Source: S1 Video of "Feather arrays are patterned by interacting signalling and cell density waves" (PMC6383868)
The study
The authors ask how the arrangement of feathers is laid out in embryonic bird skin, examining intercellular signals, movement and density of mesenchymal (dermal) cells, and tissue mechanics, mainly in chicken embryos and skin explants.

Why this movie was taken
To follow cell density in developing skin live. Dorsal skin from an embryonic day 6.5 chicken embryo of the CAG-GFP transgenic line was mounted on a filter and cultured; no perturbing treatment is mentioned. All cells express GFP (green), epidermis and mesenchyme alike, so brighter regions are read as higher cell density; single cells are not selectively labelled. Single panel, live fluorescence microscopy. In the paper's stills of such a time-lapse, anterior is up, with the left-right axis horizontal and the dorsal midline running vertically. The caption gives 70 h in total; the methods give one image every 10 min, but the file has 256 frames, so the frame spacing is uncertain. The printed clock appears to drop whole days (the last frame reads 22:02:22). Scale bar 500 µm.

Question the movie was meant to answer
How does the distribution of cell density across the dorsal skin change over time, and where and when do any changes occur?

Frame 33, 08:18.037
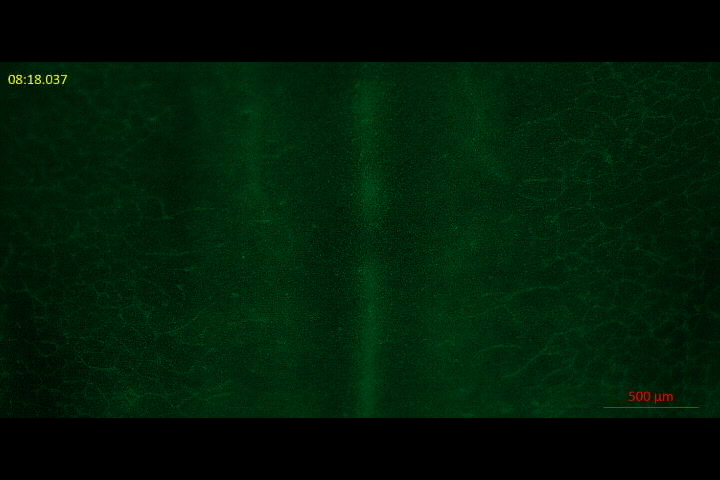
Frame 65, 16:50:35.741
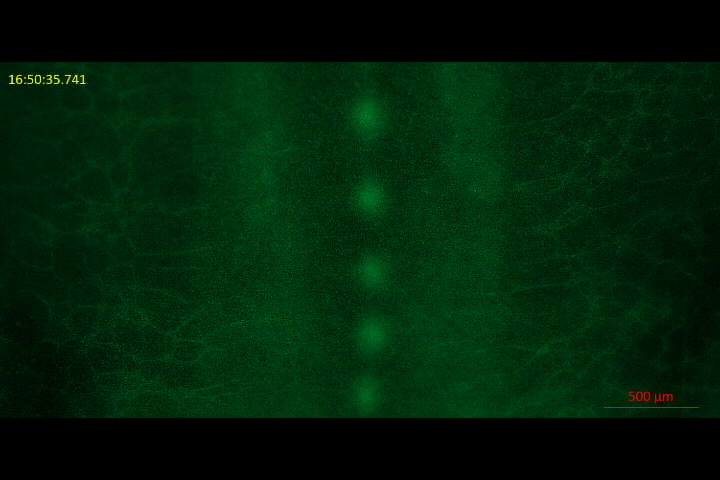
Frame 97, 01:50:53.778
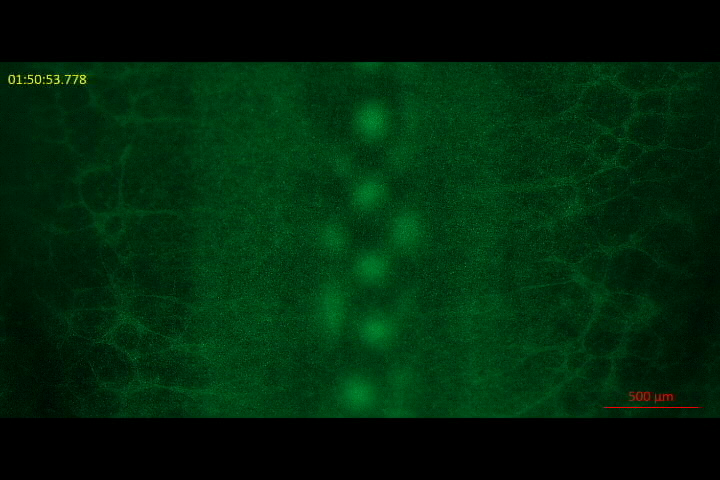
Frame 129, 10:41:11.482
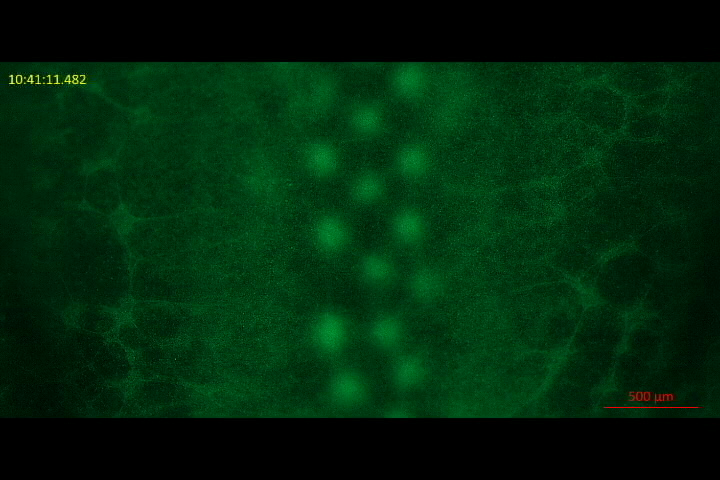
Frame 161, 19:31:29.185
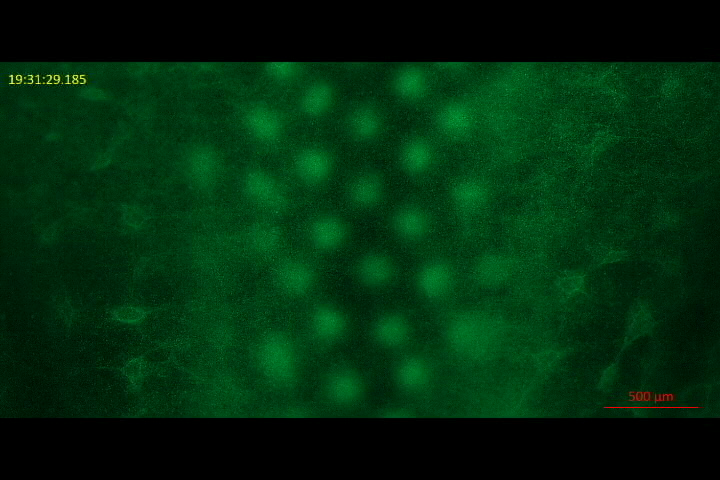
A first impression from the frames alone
Established midline primordia change spacing as flank primordia condense beside them. Seen, approximate readings from the close-ups: the gap between the second and third midline primordia widens from about 370 to 440 µm as a flank pair condenses beside it. The gaps in front and behind shrink, the rear one from about 340 to 300 µm. The initial row was graded, with spacing falling from about 430 µm anteriorly to 320 µm posteriorly. Inference: primordia are not fixed once formed. New condensations may push or pull older ones through the tissue, or bias their cell recruitment. Against a simple repulsion rule, the first gap also gains flanking foci yet shortens.

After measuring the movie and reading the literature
Young feather buds shift after they form
In one cultured chick skin all five buds of the first feather row shifted after they had formed, the gaps between them changing by 50 to 110 µm, but the timing did not match the new buds appearing beside them, and a second skin showed only small, mixed changes.

What is not shown comes first. Nothing here demonstrates that new flank primordia move older ones. Their timing fits one gap of four, the second explant does not repeat the swing, and the decisive tests (sparse cell labels, ablation of one flank focus) cannot be run on this movie.

What is seen is that the first row of feather primordia, usually drawn as a fixed starting line, is not fixed in this explant. All five tracked midline buds shift after forming. The gap between buds two and three grows from about 370 µm at frame 81 to 448 at frame 117, then falls back to about 405 by frame 140. The gap in front drops from 438 to about 330 and partly recovers; the gap behind drops from 344 to 296 and returns to 335. A fourth gap, unlisted by the reader, swings 338, 370, 292. Jitter is under 2 µm. Bud two moves forward about 65 µm while bud one moves back about 58 µm, and lateral tissue hardly moves along the body axis, so rigid drift is excluded. Buds four and five step sideways, making a zigzag.

The strong reading, that each flank pair opens its own gap, fails its check. Rates of flank brightening and gap widening correlate positively for one gap of four (0.54; others -0.31, -0.42, -0.47), no better than shuffled pairings. Bud two advances toward newer foci. In S2 Video's red mesenchyme, two gaps vary by about 35-45 µm in mixed directions; one widened early, 295 to 330 µm, as its flank first appeared, then shrank again as that flank brightened.

The best account, inferred, is lattice relaxation of condensates that remain mobile or keep exchanging cells. Twelve of 14 bud-to-flank distances grow by frame 124, but final distances stay uneven and one gap does not settle. Bodily movement and lopsided recruitment could not be separated; texture correlation failed.

The source paper already says 'dynamic relocation of cell aggregates' and 'unstable intermediates' are visible in this movie. Fig 4C stills show the altered spacing without comment. Its kymographs remove the anterior-posterior axis and its streamlines skip this window. The nearest published measurement, in live quail skin (PMC9584522), found stable primordia in controls and more displacement after low-dose Latrunculin A. What remains new is a measured gap exchange in one untreated chick midline row, of unknown cause. Tracking several explants would show whether it is common.

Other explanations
1. Each new flank pair pushes its own gap open. For: gap 2-3 starts widening near frame 88 as R23/L23 brighten (onset about 87); gap 1-2 partly re-expands (330 to 363) as its flanks mature; in S2 gap AB widened 295 to 330 µm while its right flank first brightened, though the midline buds were still forming. Against: matched rate correlations -0.31, 0.54, -0.42, -0.47, mean -0.17, no better than shuffled pairings (-0.25 to 0.21); gap 4-5 shrinks while R45 condenses; M2 moves toward newer L12/R12; S2 gap AB then falls 330 to 299 while the flank doubles in brightness. About 10%.
2. Biased recruitment moves the brightness centre without tissue movement. For: total GFP, no cell labels. Against: peak, centroid and successful Gaussian fits agree, buds stay roughly round. Texture PIV not decisive: the first version read zero motion even on moving buds, the second had broad peaks. About 30%, not separable here and compatible with the best explanation.
3. Drift or explant warping: rigid drift excluded; contraction explains the fall in total length, not a widening gap. Below 5%. Non-uniform local strain is not excluded, because interbud landmarks could not be tracked.
4. Flank light biasing the tracker: central-strip gaps agree within about 6 µm. Below 3%.

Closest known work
Nearest, opened: PMC9584522 (2022; passages). Primordia tracked in live quail explants: controls emerge 'at stable and regularly spaced positions through time'; low-dose Latrunculin A gives higher primordia displacement, transient ellipses and fusions. Same: primordia displacement measured live. Different: quail, first competent segment. Left as new: the measured gap exchange in one untreated chick midline row.
PMC6383868 (source, opened): mentions relocation of aggregates in this movie without measuring it.
PMC11161087 (opened, passages): gap-junction block adds ectopic buds while the primary hexagonal pattern is kept; nothing on moving existing buds in those passages.
PMC5507405 (opened, passages): live mouse dermal condensate formation; nothing on displacement of formed condensates in those passages.
PMC10692013, PMC10553821, PMC13226717 (abstract openings only): theory of Turing plus chemotaxis; cell recruitment into condensates; cell flows in follicle formation.

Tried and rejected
Texture PIV to separate tissue movement from recruitment: zero-shift bias, then broad inconsistent peaks, not used. 2-D Gaussian fits failed at several frames and gave no M5 result. Sigma-4 tracking jumped inside buds. S2 green tracking of the elongated top bud swings 319-404 µm, so the red mesenchymal channel was preferred; red bud C fails after frame 521. S2 changes against a flat reading: AB 295-330-297, BC 283-312-290-328 µm, and bud A moves about 47 µm posteriorly, frames 281-401. Flank-gap lag analysis: no common lag; gaps 1 and 3 turn positive only at 12 or more frames' delay, weak with smooth curves and n = 4.

